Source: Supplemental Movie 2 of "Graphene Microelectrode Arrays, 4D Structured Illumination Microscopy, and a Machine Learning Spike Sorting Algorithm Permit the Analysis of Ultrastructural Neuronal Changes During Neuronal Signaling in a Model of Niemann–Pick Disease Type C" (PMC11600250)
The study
The authors grow primary hippocampal neurons from 2-day-old rats on transparent graphene microelectrode arrays. They combine electrical recording, calcium imaging and structured illumination microscopy (SIM, about twice the resolution of widefield), and in other experiments use U18666A, an inhibitor of intracellular cholesterol transport, to mimic Niemann-Pick disease type C.

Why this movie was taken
To image a neuronal network, including axons and dendrites, live at high resolution. No drug is mentioned for this movie, so the cells are presumably untreated. Neurons express the calcium sensor GCaMP7b from a virus under a synapsin promoter; it gives the grey signal, brighter when calcium rises, and also outlines the cells. Single panel, sectioning SIM, 488 nm excitation, 60x water lens. 18 time points over 24 s (about 1.3-1.4 s apart), 10 sections per time point; whether each frame is a projection is not stated. No clock or scale bar in the frames.

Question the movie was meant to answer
How is the network arranged at this resolution, and do its structure or calcium signal change, or stay the same, over the recording?

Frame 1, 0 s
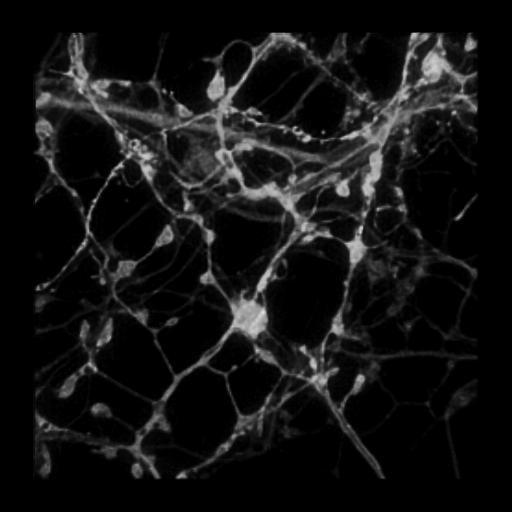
These rat hippocampal neurons have built a connected network in which cell bodies send out branching dendrites and axons that meet, bundle and cross one another. In such cultures, spikes open voltage-gated calcium channels and glutamate opens NMDA receptors; calcium rises, then pumps and exchangers clear it within about a second or more. GCaMP7b reports that rise, and its relatively bright resting fluorescence also reveals thin processes. Sampling every 1.3-1.4 s should catch network bursts or slow calcium waves but will miss or blur single spikes.

Here a bright, angular body below the centre, probably a soma, gives off several tapering processes, the thickest likely dendrites. Neurites adhere into fascicles and join at nodes, leaving an open, polygonal mesh that suggests processes pulled taut between contacts. Some thin neurites are beaded, consistent with axonal varicosities, though beading can also signal stress. Stalked bulbs could be growth cones, terminal swellings or retraction bulbs; shape alone cannot decide.

Signal fills somata, nodes and fine branches together, but brightness here mixes calcium with sensor expression and process thickness. One frame therefore cannot say whether the network is resting or firing; only changes relative to this frame can.

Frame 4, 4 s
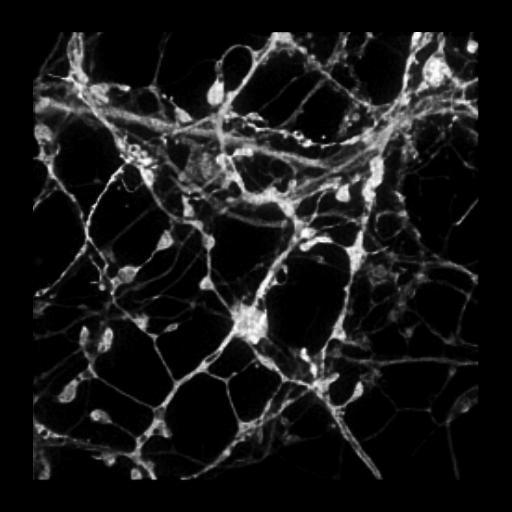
The neurons brighten together late in this interval, but the rise is not clearly a calcium event. GCaMP7b stays within about 5% through 3 s, then rises by about a third in one sampling step, in somata, thick dendrites, fascicles, beaded neurites, stalked bulbs and the dim pale cell alike. A synchronized network burst could do this: recurrent glutamatergic excitation recruits many cells within tens to hundreds of milliseconds, and each spiking cell opens voltage-gated calcium channels, so no spreading wave would be resolved here.

An imaging cause fits at least as well. Almost the whole lit network gains, with no cell or compartment left out, and fine detail gains more contrast than coarse structure, with ladder-like striping along a fascicle. In sectioning SIM, small sample movements add stripes (PMC10890859), and another recording in this study also jumps in brightness across its whole field between consecutive frames. A burst should decay over the next second or so; a persistent step would argue against one.

The branches and contacts persist. The club-shaped ending beside the central node looks more distinct, but growth cones usually advance only micrometres per minute, so a change of focus or contrast is likelier than growth.

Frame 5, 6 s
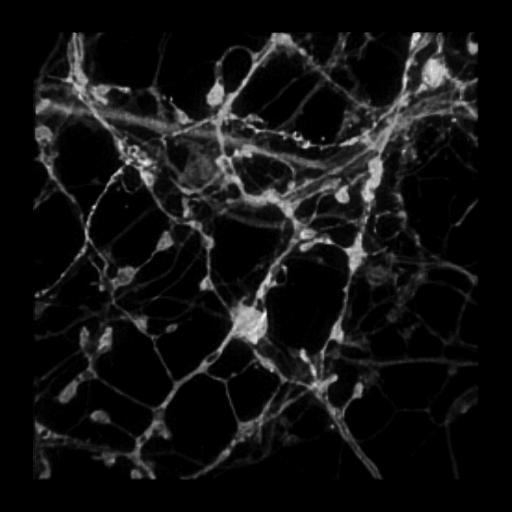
The neurons dim together over this interval: GCaMP7b falls by about a quarter and returns to its level before the 4 s rise in dendrites, fascicles, bulbs and somata. A synchronized burst predicts a fall. Once firing stops, calcium channels close, pumps and exchangers clear calcium, and the sensor releases it over about a second. But the rise leaves almost no residue after a single sample: the central and upper-right somata keep only a few per cent, and part of the upper fascicle keeps as much, so there is no sign that somata clear calcium more slowly than thin processes. They look bright mainly because they are thick and sensor-rich.

A one-sample gain shared by the whole network could therefore be a brief burst that fell between samples, or a single differently reconstructed image. Some neurites and a node look different in outline, the large pale cell among the fascicles loses internal detail, and the extra sharpness of the previous sample mostly disappears along with the brightness, which favours a contribution from imaging. A repeat rise with unchanged outlines would be more convincing evidence of firing.

The branches and contacts persist, including the paired club-shaped endings beside the central node, with no clear growth or retraction.

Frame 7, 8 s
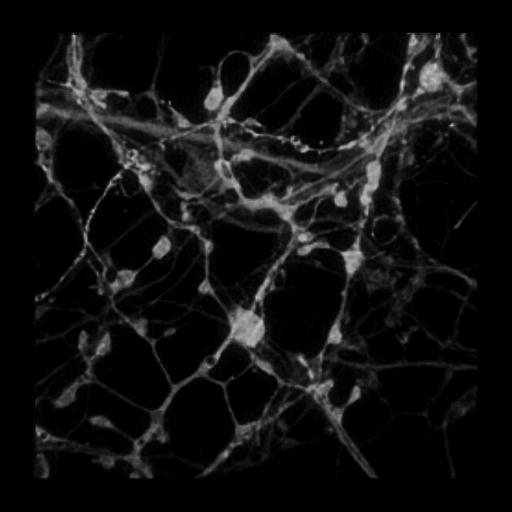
The network settles into a dimmer state, with no new burst, while parts of it change shape. GCaMP7b falls about 15% from 6 to 7 s in the somata, thick dendrites and fascicles, then holds level by 8 s. The signal had already returned to its earlier level at 6 s, so this is a drop below baseline rather than the tail of calcium clearance; bleaching or a focus change explains it more easily.

The stalked bulbs change outline within a second or two: one on the left turns from angular to rounder, and another near the lower left flattens, while their stalks stay attached. In the dendrite running down and left from the central soma, an enclosed gap changes from a narrow oval to a nearly round hole. Actin-driven remodelling is usually slower, so loosely anchored parts are probably swaying or rotating, although a shifted optical section could also reshape them. The whole network shifts slightly together, which points to sample drift.

One thin neurite departs from the rest. It arches across the open space beside the pale cell, from a club-like stem next to the dendrite toward the central branch point, and it fades more than its neighbours, to about four-fifths of its earlier brightness relative to them. It may be thinning or leaving the section. The nodes and paired club-shaped endings keep their connections.

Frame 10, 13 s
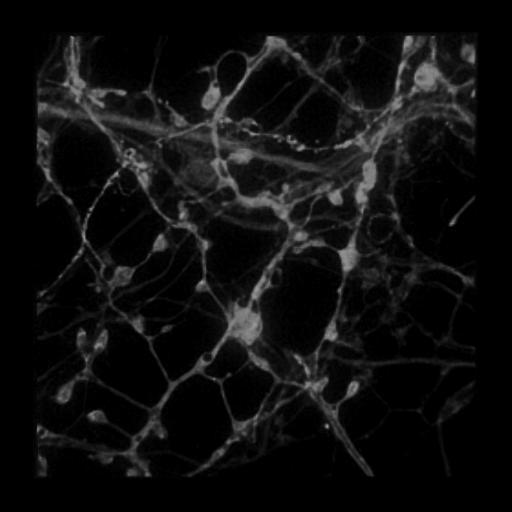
A neurite seems to give way here. Between 8 and 10 s the thin process arching across the open space beside the pale cell vanishes, and in the same step the club-like stem at its base swells into a smooth, rounded bulb about 1.5 times larger in area. The bulb stays, and the arch does not return by 13 s. Neurites in culture are under tension, so an arch that lost its far attachment could recoil within a second or so and pool its cytoplasm at the base; its fading by 8 s fits a process already thinning or lifting off. That is probable, not proven. Nobody can see the break itself, and the bulb gains more signal than the visible arch loses, so some of it may have tilted into the section. A neurite under the pale cell also fades, yet other nearby thin processes stay equally visible, so a focus shift alone is less likely.

The somata, thick dendrites and fascicles keep dimming together, by about a fifth from 8 to 13 s, with no new burst. That is slow for calcium clearance; bleaching under repeated SIM illumination or a focus change fits better.

Other shape changes remain attached and look like sway or tilt. The elongated bulb at the lower left becomes shorter and rounder, the angular one further up narrows toward its stalk, and the pale cell regains a rounded outline. The main nodes, loops and paired club-shaped endings persist.

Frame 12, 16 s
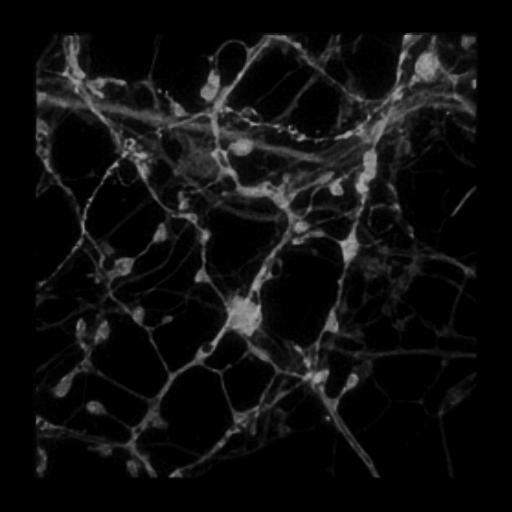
The neurons brighten slightly: GCaMP7b rises about 10% in the somata by 14 s, less in the thick dendrites, then changes little by 16 s. The fascicles follow the somata, and the fine mesh at the lower right stays dim. Renewed network firing could load somata and dendrites with calcium, but the rise is small and shared, has no sharp onset, and comes while the whole network reverses its drift and moves quickly, so a focus change could equally produce it. Bleaching cannot, because bleached sensor would not recover across the field within seconds; any bleaching must be hidden beneath changes in calcium or focus.

The new bulb beside the dendrite keeps its rounded form and the arched neurite remains absent. A brief tilt should have reversed by now, as the other bulbs do, so this persistence favours a real loss and recoil, or a lasting displacement out of the section.

The lower-left bulb lengthens again on its attached stalk, favouring reversible swaying or tilting over growth. The pale cell loses some of its rounded outline, supporting a focus shift. The main nodes, loops and paired endings remain connected.

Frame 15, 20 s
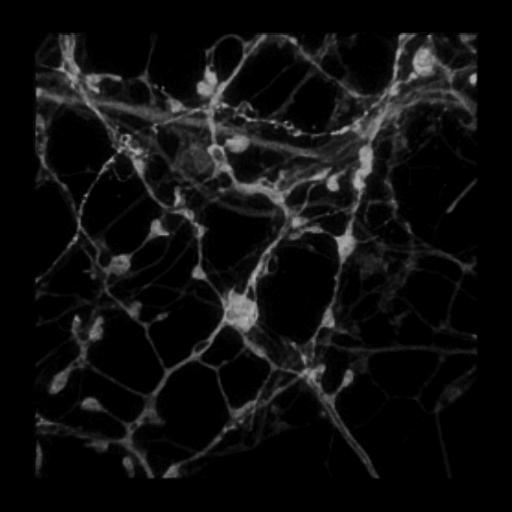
The brightening grows, peaks at 18 s and then recedes. GCaMP7b climbs by a further fifth or so from 16 to 18 s in the main somata, thick dendrites, fascicles and most bulbs, carrying the somata close to their level at 0 s, then falls about 15% by 20 s. The fine mesh at the lower right stays faint. Renewed firing followed by calcium clearance could produce this. However, the signal built over several samples and fell within about one, the reverse of the fast rise and slower decay expected from a single burst. A train of firing that ended abruptly might do it, but a slow focus change fits at least as well, so this weakens a second-burst reading.

Dendrites and bulbs change outline without detaching. The gap in the dendrite below the central soma, round at 17 s, is elongated again at 18 s, while the gap in the dendrite beside the pale cell widens into a rounder ring by 20 s. The bulb under the upper loop becomes two-lobed, and the angular left-hand bulb rounds up. Tilting or a shifted optical section is likelier than rebuilding within seconds. The rounded bulb left beside the pale cell's dendrite does not revert, and the arch stays missing. The network keeps drifting as a unit, with its main nodes intact.

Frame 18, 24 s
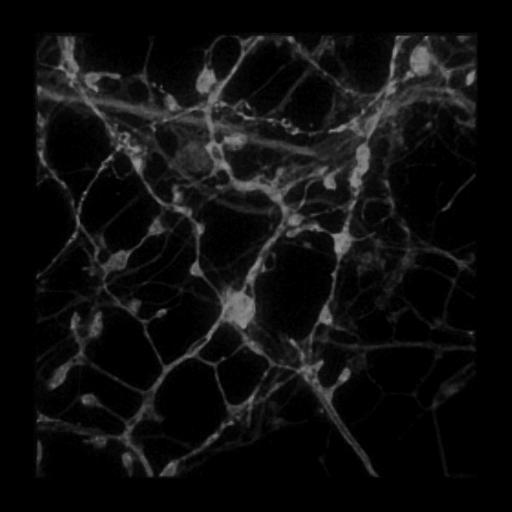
The network dims again with no new burst: GCaMP7b falls gradually, by about 15%, in the somata, thick dendrites and most bulbs from 20 to 24 s. Calcium clearance could contribute, but the fine neurites on the right stay visible, some more clearly, while thicker parts fade. A calcium fall shared by all cells would not predict that, so a shifted optical section probably explains part of the change. Bleaching may add to it: somata end about 30% below their first level, and another recording in this study, from untreated cells, loses a similar share smoothly over 20 frames.

Several shape changes reverse too. The ring in the dendrite beside the pale cell narrows toward an oval, the two-lobed bulb under the upper loop becomes a single tapered body, and a rounded left-hand bulb stretches along its neurite. Such reversals within seconds favour tilting or focus over remodelling.

One change does not reverse. The neurite arch lost between 8 and 10 s never returns, and the bulb that replaced its stem is still there, so the likeliest structural event in these 24 s is one thin process detaching and recoiling. The other main branches, nodes and paired endings persist, with no clear growth. The rise near 4 s could still be synchronized firing, but its uniformity and its single-sample duration leave an imaging cause just as likely.

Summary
Cultured hippocampal neurons join somata, branching dendrites and axons, bundled into fascicles, into an open mesh through which synaptic excitation could recruit many cells together. Spiking opens calcium channels, and pumps and exchangers then clear the calcium; GCaMP7b reports the balance, mixed with sensor amount, process thickness and focus.

At 0 s the mesh was already established. Near 4 s GCaMP7b rose by about a third across almost the whole network in one sampling step, and was back at its earlier level by 6 s. A synchronized burst could do this, but so could one differently reconstructed image: every compartment gained, and fine detail sharpened and striped at the same moment. The neurons dimmed further to 13 s, recovered from 14 to 18 s, then dimmed again to 24 s. The gradual second rise and quicker fall fit a burst poorly. Focus probably contributed, and bleaching may explain the net loss of about 30% in somata but not the recovery.

Between 8 and 10 s a thin neurite arching beside the pale cell vanished while its club-like stem swelled into a rounded bulb, and neither change reversed. The process probably detached and recoiled. Other bulbs and dendritic gaps changed outline reversibly, the network drifted as a unit, and the main branches and nodes stayed connected.

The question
The movie answers the structural part fairly clearly and the calcium part only partly. The neurons form a polygonal mesh in which somata, thick dendrites, fascicles and fine, sometimes beaded neurites meet at nodes. The main branches and nodes persist from 0 to 24 s, with no clear growth; the exception is the arched neurite that disappears by 10 s, leaving a lasting bulb. Most other outline changes reverse and are more likely tilting or focus. The GCaMP7b signal does change: it rises near 4 s, falls by 6 s, is low at 13 s, recovers to a peak at 18 s and is low again at 24 s. Whether any of this is firing remains unresolved, because the changes are shared by the whole network, sampling is slow and focus shifts.

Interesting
1. The arched neurite beside the pale cell fades by 8 s, is gone at 10 s and stays gone, while its stem becomes a bulb about 1.5 times larger in area. Release of tension and recoil is my leading guess; I am fairly confident of the lasting change, moderately of the mechanism, because the bulb gained more signal than the visible arch lost and some material may have moved into the section. Faster z-stacks with a membrane dye and a calcium-insensitive fill, or laser cutting of a similar neurite, would test it.

2. Stalked bulbs change shape within seconds yet stay attached; the lower-left one is shorter at 13 s and longer at 16 s. They may be loosely anchored endings, growth cones or retraction bulbs swaying in the medium. I am moderately confident of movement or tilt, not of identity. Actin and microtubule labels, and stopped flow, would test this.

3. A gap in the dendrite running down and left from the central soma is an oval slit at 6 s, round from 8 to 17 s and a slit again by 24 s. It could be a vacuole, or a space between adhering neurites that twist or part; confidence is low. A membrane dye with an extracellular tracer, or electron microscopy, would distinguish them.

